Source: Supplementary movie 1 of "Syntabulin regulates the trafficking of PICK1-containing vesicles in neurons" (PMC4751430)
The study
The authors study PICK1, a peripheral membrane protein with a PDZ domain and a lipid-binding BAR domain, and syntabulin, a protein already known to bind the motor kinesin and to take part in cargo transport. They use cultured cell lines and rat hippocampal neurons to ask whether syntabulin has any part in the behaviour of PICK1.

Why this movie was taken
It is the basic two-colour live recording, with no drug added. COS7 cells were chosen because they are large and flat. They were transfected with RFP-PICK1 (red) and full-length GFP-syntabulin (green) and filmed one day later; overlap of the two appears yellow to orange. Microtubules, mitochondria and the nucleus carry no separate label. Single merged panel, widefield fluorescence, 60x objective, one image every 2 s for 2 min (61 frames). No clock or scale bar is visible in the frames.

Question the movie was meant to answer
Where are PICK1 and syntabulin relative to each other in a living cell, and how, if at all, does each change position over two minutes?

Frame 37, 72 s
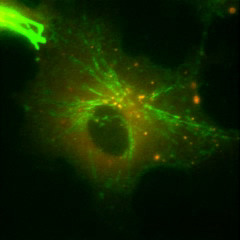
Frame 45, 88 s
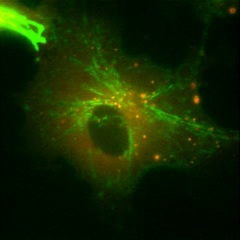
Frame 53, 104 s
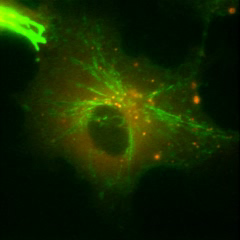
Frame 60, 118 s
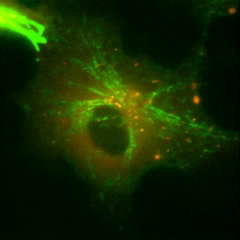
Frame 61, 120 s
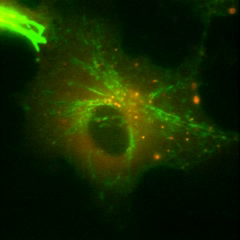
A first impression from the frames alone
A carrier seems to change from PICK1 plus syntabulin to mainly PICK1 during its outward trip and stays that way when it nearly stops. Seen: the punctum on the bundle shows both signals from about 70 to 84 s. It moves outward between about 82 and 94 s, and from about 92 s the punctum at the end of that path is dominated by PICK1. It remains so to about 112 s while hardly moving. Sequential exposure can split the signals of a fast carrier, but it does not explain a lasting imbalance on a nearly stationary one. Inference: syntabulin may leave the carrier at or after an outward run, as expected if an adaptor unloads at the end of a trip. The main alternatives are that a second, PICK1-rich punctum has replaced the first (a fainter spot lies beside it), or that bright syntabulin filaments lent the first punctum its signal.

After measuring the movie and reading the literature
Carrier keeps syntabulin; red flashes look like timing
A moving dot that seemed to lose one of its two proteins during an outward trip keeps both to the end of the movie; it looks red only for a few seconds around fast jumps, most likely because the two colours are recorded a moment apart.

What could not be tested comes first: the raw channels and the exposure order are unavailable, and the whole-cell search for lasting losses caught only 38 of 68 synthetic losses.

The reader proposed that a carrier holding PICK1 and syntabulin sheds syntabulin on an outward trip and stays mainly PICK1 when it nearly stops. In the one carrier named, followed frame by frame to the end, no lasting change is seen. Two carriers use this bundle. The brighter, A, sits almost still at 70-92 s with both signals. The fainter, B, runs outward at 84-92 s, stops beside A and at 94 s is back inward. Red brightness stays with each across the meeting. So the trip was B's and the end punctum was A. From 94 s A is mobile: it steps out, drifts inward about 8 px, and jumps outward at 104 s.

A's green/red ratio is low in 2 of 11 frames from 92 to 112 s (0.28 and 0.39 at 104-106 s) and 0.46-0.63 in all seven frames from 108 to 120 s. A coarser aperture measure puts the dip at 102-108 s, with full recovery. At 104 s green lies about 3 px behind red, near the previous position. A did the same at 68 s, when green was missing during a jump and present on stopping.

Across fast steps green trails red in 74 of 94 in this movie, 12 of 15 and 59 of 59 in two others, while a perpendicular control is at chance. Green had also been stronger behind before the jump in 67 of 94, so filament background or earlier motion contributes. When carriers stopped, 0 of 15 suitable cases had lost their green. I infer that green is exposed shortly before red; the Methods passages name one camera and give no order. Colour stored in 2x2 blocks makes the hue of small dots still less reliable.

Seven tracks in three movies were flagged for lasting loss. None is a clean outward run; most are explained or confounded by filament green. One almost still punctum in Suppl. movie 4 stays green-poor after leaving a filament and is unresolved.

The source paper reports bidirectional comigration, and its Fig 3B shows another carrier in this cell turning redder and orange again, without comment. KIF1A and BACE1 likewise travel together both ways. Rare unloading elsewhere remains open. This case is a mistaken identity plus, most likely, colour timing.

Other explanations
1. Real lasting unloading from A: about 0.02. Against: green/red is 0.46-0.63 in all 7 frames from 108 to 120 s.
2. Brief reversible loss at 102-108 s: about 0.05. For: dip outlasts the jump by 1-2 frames. Against: a green peak about 3 px behind at 104 s.
3. A second PICK1-rich punctum replaced the first: about 0.03. For: B comes within 3-4 px at 92 s. Against: red brightness is continuous without a swap (A 36.9 to 37.1, B 23.6 to 22.2), and whichever carrier sits at x~196 at 94 s has green.
4. Filament lent green: about 0.05 for A, because a green spot moves with A in the green kymograph and its excess over the temporal median is mostly 14-25. It is serious elsewhere: B's ratio swings from -0.1 to 2.0, and the flagged main track loses green in one frame on stepping off filament-rich ground (28 to 6, frames 11-12) and has it again at frame 24.
5. Codec chroma: adds to the unreliable hue; unlikely to make a directional trail alone.

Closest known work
Nearest opened: PMC4751430 (source; passages): the same carriers comigrating both ways; differs in that no colour ratio is followed. PMC5132087 (opened, passages): KIF1A-GFP and BACE1-mCherry move together in both directions in axons, channels described as simultaneously visualised; other proteins and cells, no unloading event. Search abstracts only, not opened: PMC10662051 (reversals with both motors bound, no regulator), PMC9203973 (phosphorylation can load and unload kinesin cargo), PMC10287671 (syntabulin carries syntaxin 1B). Nothing is left as new: what remains is a note on colour timing in this movie.

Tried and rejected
Regression of colour offset on displacement over all puncta: rejected, because the nearly immobile SBD movie gives the same slope (-0.20); replaced by isolated fast steps with a perpendicular control. Green/red against speed, main movie: median 0.61 at rest, 0.54 fastest; green-poor fraction 0.07 against 0.13: small effect.
Search for lasting loss: synthetic losses were caught in only 38 of 68, 2 of 4 and 21 of 34 tracks, so absence is weakly tested. Seven flags followed: main one steps off filament and regains green; Suppl. movie 2 one fades beside bright green structures with one dim frame; of five in Suppl. movie 4, three lie in very bright green surroundings, one starts with little green near filaments, and one (frames 28-41, x~128, y~90) goes from green 24 to about 0 and stays low on an almost still punctum after leaving a filament. That last one is the only result that goes against my reading for the class; filament crossing or a new punctum would also give it, and it is not an outward run.
Alternative identity, the off-bundle carrier (x 185-194, y 137-143): green 20-32 throughout 70-118 s.

